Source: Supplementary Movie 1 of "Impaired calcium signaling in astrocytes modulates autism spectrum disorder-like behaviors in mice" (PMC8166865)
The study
The authors use mice lacking IP3R2, a receptor that releases calcium from intracellular stores, and wild-type mice, to ask what astrocytes do in social and repetitive behaviour. Part of the work looks at ATP outside astrocytes in slices of medial prefrontal cortex.

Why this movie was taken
It is the wild-type, vehicle condition of a set of four (wild-type or IP3R2 knockout; ACSF or the drug CNO). Astrocytes express hM3Dq, a receptor activated by CNO, and ATP1.0, a green fluorescent sensor at the cell membrane that reports extracellular ATP. Here a glass pipette beside the target astrocyte puffs only ACSF (saline, no CNO) for 200 ms. Two-photon imaging of an acute slice, one greyscale panel, 256 x 256 pixels. The methods give 0.129 s per frame and recording from 60 s before to 60 s after the puff, but the 151 frames here do not match this, so frame interval and puff time are unsure. No clock or scale bar is visible.

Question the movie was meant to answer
Does the ATP sensor signal change over time in wild-type tissue given an ACSF puff, and if so, where?

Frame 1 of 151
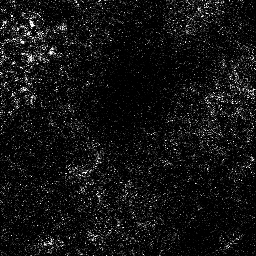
The tissue is living medial prefrontal cortex, where astrocytes spread fine, sponge-like processes among neurons and vessels. They carry ATP1.0 on their membranes, so it brightens when ATP outside the cell binds it. They also carry hM3Dq, which couples to Gq: CNO would drive IP3 production and, through IP3R2, calcium release from the endoplasmic reticulum. In other studies astrocyte calcium rises can promote ATP release, and surface enzymes soon break that ATP down to adenosine. With no CNO here, ACSF should leave hM3Dq idle, so the puff tests whether fluid pressure or spontaneous release alone raises ATP, since mechanical disturbance can also make astrocytes release it.

At the start the astrocytes give a weak, patchy sensor signal, with no plume or front of ATP apparent. Brighter clumps in one territory are probably dense sensor-bearing processes, and a short curved band elsewhere may be astrocyte membrane wrapping an unlabelled cell body. The broad dark area between them could be tissue with little sensor, a vessel, or the pipette's shadow. A single frame cannot separate high ATP from high sensor expression, and the low photon count makes single bright specks unreliable, so this is provisionally the resting baseline against which sustained, local changes must be judged.

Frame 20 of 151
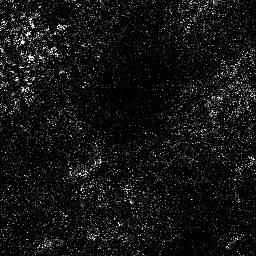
The astrocytes hold a steady resting state over this interval, with no ATP rise standing out from the flicker. The same clumps in the brightest territory and the same curved band persist in place, while the specks around them change from frame to frame as photon noise would. That persistence supports the earlier reading that these patches mark where sensor-bearing membrane is dense; a brief puff of released ATP would be expected to spread and fade. It does not exclude a constant local ATP level.

Resting extracellular ATP is generally reported as low, kept down by surface enzymes that balance slow leak and release, so most of the sensor is probably unbound here. The poorly labelled central area also stays dark, with no signal spreading into it, and the tissue shows no clear displacement. The ACSF puff may therefore not have happened yet, or it caused no detectable response; these frames cannot tell which.

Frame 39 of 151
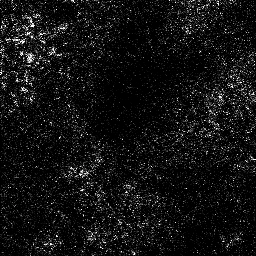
The astrocytes remain at rest, with no rise in extracellular ATP that outlasts or exceeds the flicker. The brightest territory varies most, but its clumps keep their places and return to similar brightness, with no lasting gain and no spread into neighbouring processes. Photon noise grows with signal, so stronger flicker is expected where sensor-bearing membrane is dense and need not mean local release. The curved band and the dimmer territories across the dark area also hold steady.

In other work ATP1.0 brightens within about a second of ATP arriving and also responds to ADP, the first breakdown product. Rapid removal of ATP's end phosphate would therefore not by itself hide a large release, although a small or very confined one could be lost in this noise. With no sign of the puff in the tissue, this is probably still baseline, and it cannot yet show that ACSF is without effect.

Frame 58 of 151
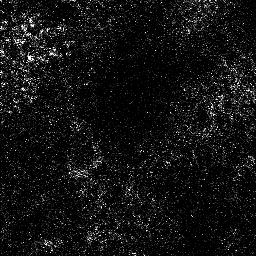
The astrocytes stay at rest, and extracellular ATP shows no rise that builds, lasts or spreads. Clumps in the brightest territory flicker in place, and the whole field has dimmed by only a few per cent since the start, as slow bleaching would do. The poorly labelled area stays dark.

Taken over many resting frames, the curved band is the brighter part of a teardrop outline, a rounded, dimmer body with a thick base that narrows into a process pointing toward the clumped territory. This is probably a single cell seen in section. Astrocyte processes may be wrapping an unlabelled neuron, whose tapering shape would fit a pyramidal cell, or a sensor-bearing cell may be showing its own membrane around a dim interior; ATP1.0 alone cannot separate these. A dark pocket edged by brighter membrane also persists in the territory across the dark area. Single frames catch these outlines incompletely because few photons are collected, so their sharpening and fading is not evidence of local ATP release.

Nothing marks the puff, so this is either continuing baseline or an ACSF puff without a detectable response.

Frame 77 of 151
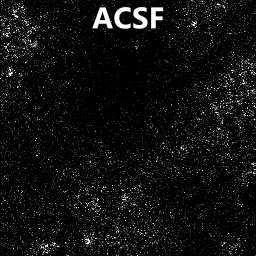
The ACSF puff now reaches the tissue and pushes it mechanically, without a visible rise in extracellular ATP. The astrocytes hold their resting pattern up to the frame before the ACSF label, then change within that single frame: the brightest territory loses its inner part, the cup-shaped membrane vanishes and the poorly labelled area widens. The clumps nearest that area jump away from it by roughly 7% of the field width, and membranes across it and beyond the cup move outward by about 3–4%. Fluid therefore probably spread from a pipette tip near the dark area, pushing processes outward and partly out of focus.

The dimming, to about half the resting signal in the clumped territory and at the cup, should not be read as an ATP fall. ACSF could dilute ambient ATP and unload some sensor, but that alone would not move landmarks. The compact bright spot beyond the cup is a resting landmark carried outward with its neighbours, so it is not a new site of ATP release.

The earlier frames can now be taken as baseline, provided the label marks the puff. The test is whether the pattern recovers or ATP rises later.

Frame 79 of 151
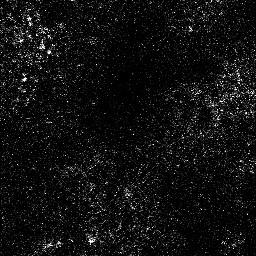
The tissue is springing back after the ACSF push. Astrocyte landmarks on several sides shift toward the poorly labelled area in successive frames, farthest in the clumped territory and less in those across from it. This converging motion supports the earlier idea of fluid spreading from a tip near that area: once pressure ends, the elastic mesh of processes relaxes inward. Most of the sideways recoil is done within these two frames, leaving landmarks about 1% of the field width outside their resting places. The ACSF label is also gone.

The compact bright spot beyond the cup moves back with its neighbours, as a resting piece of sensor-bearing membrane should. The clumped territory and the cup remain well below their resting signal, so much of their membrane is probably still out of focus. Along the inner edge of the opposite territory, next to the dark area, signal is already somewhat above rest. Processes shifted into the imaging plane could do this, and so could ATP released where the puff struck hardest. The two cannot be separated while the tissue is displaced.

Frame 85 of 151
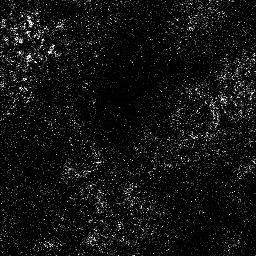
The tissue continues to recover from the ACSF push, now mainly by the astrocyte membranes settling back toward the imaging plane. For about three frames the signal stays low; then, over the last three, the cup-shaped membrane reappears, processes across the dark area form a sharp curved edge around the rounded pocket seen at rest, and the clumped territory climbs to nearly nine-tenths of its resting signal. Familiar structures returning almost together fit elastic recovery better than ATP release, which should brighten membrane around a source without restoring lost outlines.

The compact spot beyond the cup, a resting landmark, flares to about twice its usual signal and then falls back over two or three frames. It probably passed through the centre of the imaging plane, though a tiny, confined ATP release cannot be excluded.

The inner edge of the opposite territory stands out differently. Its signal is now some 40–50% above rest, and the gain reaches a little farther into that territory. This could be membrane newly brought into the plane or a first local rise in ATP, so it should be followed as the tissue settles. The dark area itself stays dark.

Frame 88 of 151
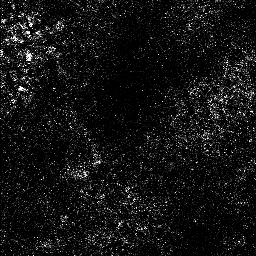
The astrocyte mesh has largely stopped moving sideways after the ACSF push but is still settling in depth, and sensor signal now passes its resting level across the dark area. The main clumps and the cup-shaped membrane hold their positions and have regained about their resting brightness. In the opposite territory, signal has climbed over these frames to nearly 20% above rest, far outside its resting flicker.

This gain comes with a change in structure. The sharp curved edge is lost within one frame and diffuse signal fills its rounded pocket. Bound ATP can brighten only membrane that carries the sensor, so the filling fits the imaging plane sliding off a dim cell body into fine processes above or below it. Such a slide could also raise the average signal by bringing more membrane into view.

ATP released by the mechanical push is the other candidate, since a saline pulse from a pipette is itself used to stimulate cultured astrocytes mechanically, and magnetically applied force makes them release ATP in other work (PMC7724146). A rise centred near the presumed pipette tip would fit, but here it cannot be told apart from refocusing.

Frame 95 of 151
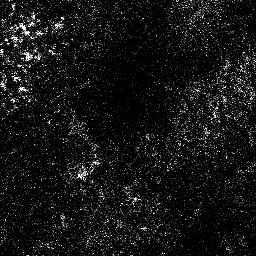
Sensor signal rises above its resting level in most labelled territories after the ACSF push. The territory across the dark area, the first to brighten, stands a fifth or more above rest; the clumped territory steps up within about two frames to roughly 15% above, and the cup and the processes beyond it follow. The poorly labelled area does not brighten, so the gain belongs to sensor-bearing tissue rather than to a general offset of the image.

The landmarks hold still sideways, but the fine pattern of membrane keeps drifting away from its resting form and the pocket's edge does not return. The mesh is therefore probably still settling in depth. A new plane richer in membrane would raise the signal in many places at once, as seen here.

A modest, widespread ATP rise set off by pressure is also possible, and the order, from the edge of the dark area outward, could reflect spread from near the pipette. It could equally reflect unequal displacement, since the clumps and cup had been pushed farther out of view. The cup's changes from one frame to the next are mostly photon noise on this rising level. With no CNO, hM3Dq should contribute little.

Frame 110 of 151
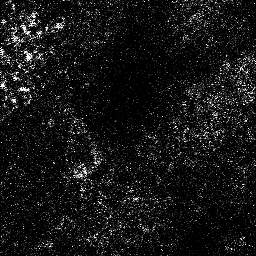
The astrocytes now hold a raised sensor signal after the ACSF push. Clumped territory, cup and opposite territory sit roughly 20–25% above rest and the processes beyond the cup slightly less, several times their resting flicker, while the dark area stays at its old level. The rise has levelled off rather than continuing to spread, and no compact plume stands out.

Two explanations remain. Pressure may have made the tissue release ATP, with ATP or ADP keeping the sensor partly occupied. Or the tissue may have settled a little outward and in depth, leaving the microscope viewing a neighbouring layer with more membrane. The second has direct support: landmarks stay displaced by about 1% of the field width, the fine pattern differs clearly from baseline, and some resting structures, including compact spots near the edge of the field, have dimmed while others appeared. A uniform ATP rise should brighten the old pattern, not replace it.

The ACSF label appeared near the middle of the movie. If these 151 frames span the stated 60 s before and after the puff, this moment is roughly 25 s after it. That is a guess, but a pressure-evoked or receptor-driven release would have had time to develop, so the plateau cannot be dismissed as no response.

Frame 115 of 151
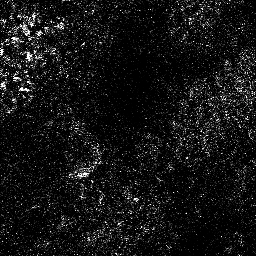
The astrocytes keep the raised sensor signal, with no further build-up or spread. Clumped territory, cup and opposite territory remain roughly 20–25% above their level before the puff, and the dark area is unchanged. A brief pulse of ATP cleared by surface enzymes would be expected to fade, so a plateau means either that ATP or ADP is still being supplied, that the sensor unbinds slowly, or that the imaging plane has stayed slightly shifted.

The cup-shaped membrane looks sharper in some frames than in others, but its brightness as a whole is steady and its teardrop form is the same when these frames are taken together. The changes are therefore mostly photon noise and do not need repeated ATP release. The row of clumps along the lower edge of that territory likewise persists and only varies in clarity.

The steadiness of the new pattern suggests the tissue has stopped settling, with the membrane now in view still different from that seen at rest. This favours the shifted-plane explanation without excluding a modest ATP rise.

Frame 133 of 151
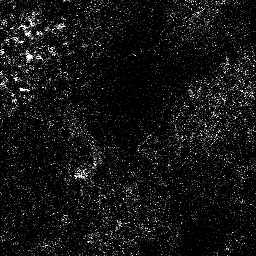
The sensor signal begins to ease from its plateau while staying above rest. From about frame 122 the gain across the field falls from nearly 20% to about 13%, and the clumped, cup and opposite territories decline together. Over the same frames their fine membrane pattern becomes more like its resting form again. This pairing is informative: if the tissue is slowly relaxing toward its original plane, signal and structure should return together, whereas clearance of ATP alone would lower the signal without restoring the old pattern. Some clearance, or bleaching, may still contribute.

The most prominent clump in the brightest territory does not change now; it has been brighter and more compact since the tissue settled and keeps that level. Clumps near the territory's lower edge become slightly dimmer, with the rest of the decline. The cup-shaped membrane keeps its outline and bright base, with only frame-to-frame noise, and the territory across the dark area stays diffuse.

If the earlier timing guess holds, this is about 45 s after the puff. No new or delayed rise appears, as expected if hM3Dq is idle.

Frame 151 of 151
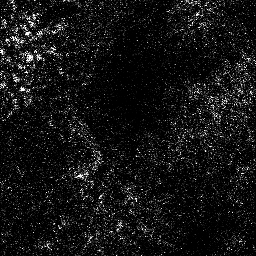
The astrocytes end the movie with sensor signal still above its level before the puff, by about 10–15% across the field and somewhat more in the clumped territory, the cup and the opposite territory. It varies without a trend through this interval. The prominent clump keeps its brightness to the end; its grainier look in the last frame is within photon noise. The cup holds its outline with a brighter base, and the territory across the dark area stays diffuse, so the tissue has not fully returned to its resting plane.

Over the whole movie, the clear response to ACSF was mechanical: the tissue was pushed at once, sprang back within a few frames and stayed slightly displaced. A modest, broad and lasting signal gain followed. Because it came with a changed membrane pattern and eased as that pattern partly returned, refocusing probably explains much of it, but pressure-evoked ATP release cannot be excluded.

No compact, strongly growing ATP plume developed, which fits hM3Dq staying idle without CNO. This control alone cannot show whether hM3Dq or IP3R2 drives ATP release; that needs the CNO and knockout recordings.

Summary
Astrocytes in this prefrontal slice carry ATP1.0 on fine processes, so the sensor should brighten where extracellular ATP rises. Without CNO, their hM3Dq receptors should stay idle, leaving the ACSF puff mainly a mechanical stimulus. Up to frame 76 the astrocytes kept a steady, patchy signal, strongest where sensor-bearing membrane is probably dense. With the ACSF label at frame 77, the mesh of processes was pushed outward within one frame, by roughly 7% of the field width at the nearest clumps, and partly out of focus; signal in the clumped territory and at the cup halved. Most sideways recoil was over by frame 79, but landmarks stayed about 1% of the field width outside their resting places. The cup had returned by frame 85. Signal then passed its resting level, first along the territory across the dark area (frames 79–88), then in the clumps and at the cup (frames 90–95), and levelled off 15–20% above rest across the field from about frame 100. It eased a little after frame 122 and was still above rest at frame 151. If the movie spans 120 s, the plateau was reached about 20 s after the puff and observation continued for about 60 s; these times are guesses.

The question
Yes, the signal changes, but its cause is only partly answered. It first falls at the puff (frame 77) in the clumped territory and at the cup, because tissue moves. It then rises and stays raised: about 20–25% above baseline in the clumps, cup and opposite territory at frames 96–115, less beyond the cup, and not in the dark area; percentages are approximate because the displayed contrast cuts off the dimmest signal. Baseline varied by only a few per cent, so this is not flicker. The gain is broad and modest, without a compact plume. In the companion wild-type CNO recording, one patch beside the dark area climbs to nearly three times its baseline, so a release of that kind would have been seen here. The knockout ACSF recording shows neither comparable movement nor a lasting gain, so it does not test what displacement alone does. The knockout CNO recording does show displacement, followed by lasting local gains and losses.

The fine membrane pattern changes as the gain appears and partly returns as it eases, so a shifted imaging plane probably explains much of it. Mechanically evoked ATP release, reported for cultured astrocytes (PMC7724146), remains possible. An inert membrane marker imaged alongside, or a sensor unable to bind ATP, would separate them.

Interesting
First, the cup is the brighter part of a teardrop outline with a tapering process, seen before and after the puff. It may be astrocyte membrane wrapping a pyramidal neuron, where released ATP could act, or a cell carrying the sensor itself. I am sure of the shape, not the identity; a neuronal marker and image stacks would test it.

Second, the tissue recoils quickly sideways but seems to creep in depth for much longer. The opposite pocket's sharp edge is lost at frame 86 and has not returned by frame 151, while the overall pattern drifts from its resting form until about frame 100 and partly back after frame 122. I am fairly confident; repeated puffs imaged in volume would test it.

Third, the gain begins at the edge of the dark area, near the presumed pipette tip, and reaches other territories later. This could be ATP spreading from mechanically stimulated processes, or regions refocusing at different times. My confidence in release is low; repeating with an ATP-degrading enzyme, or a P2Y1 antagonist, which blocks this type of sensor (PMC10830686), would help.

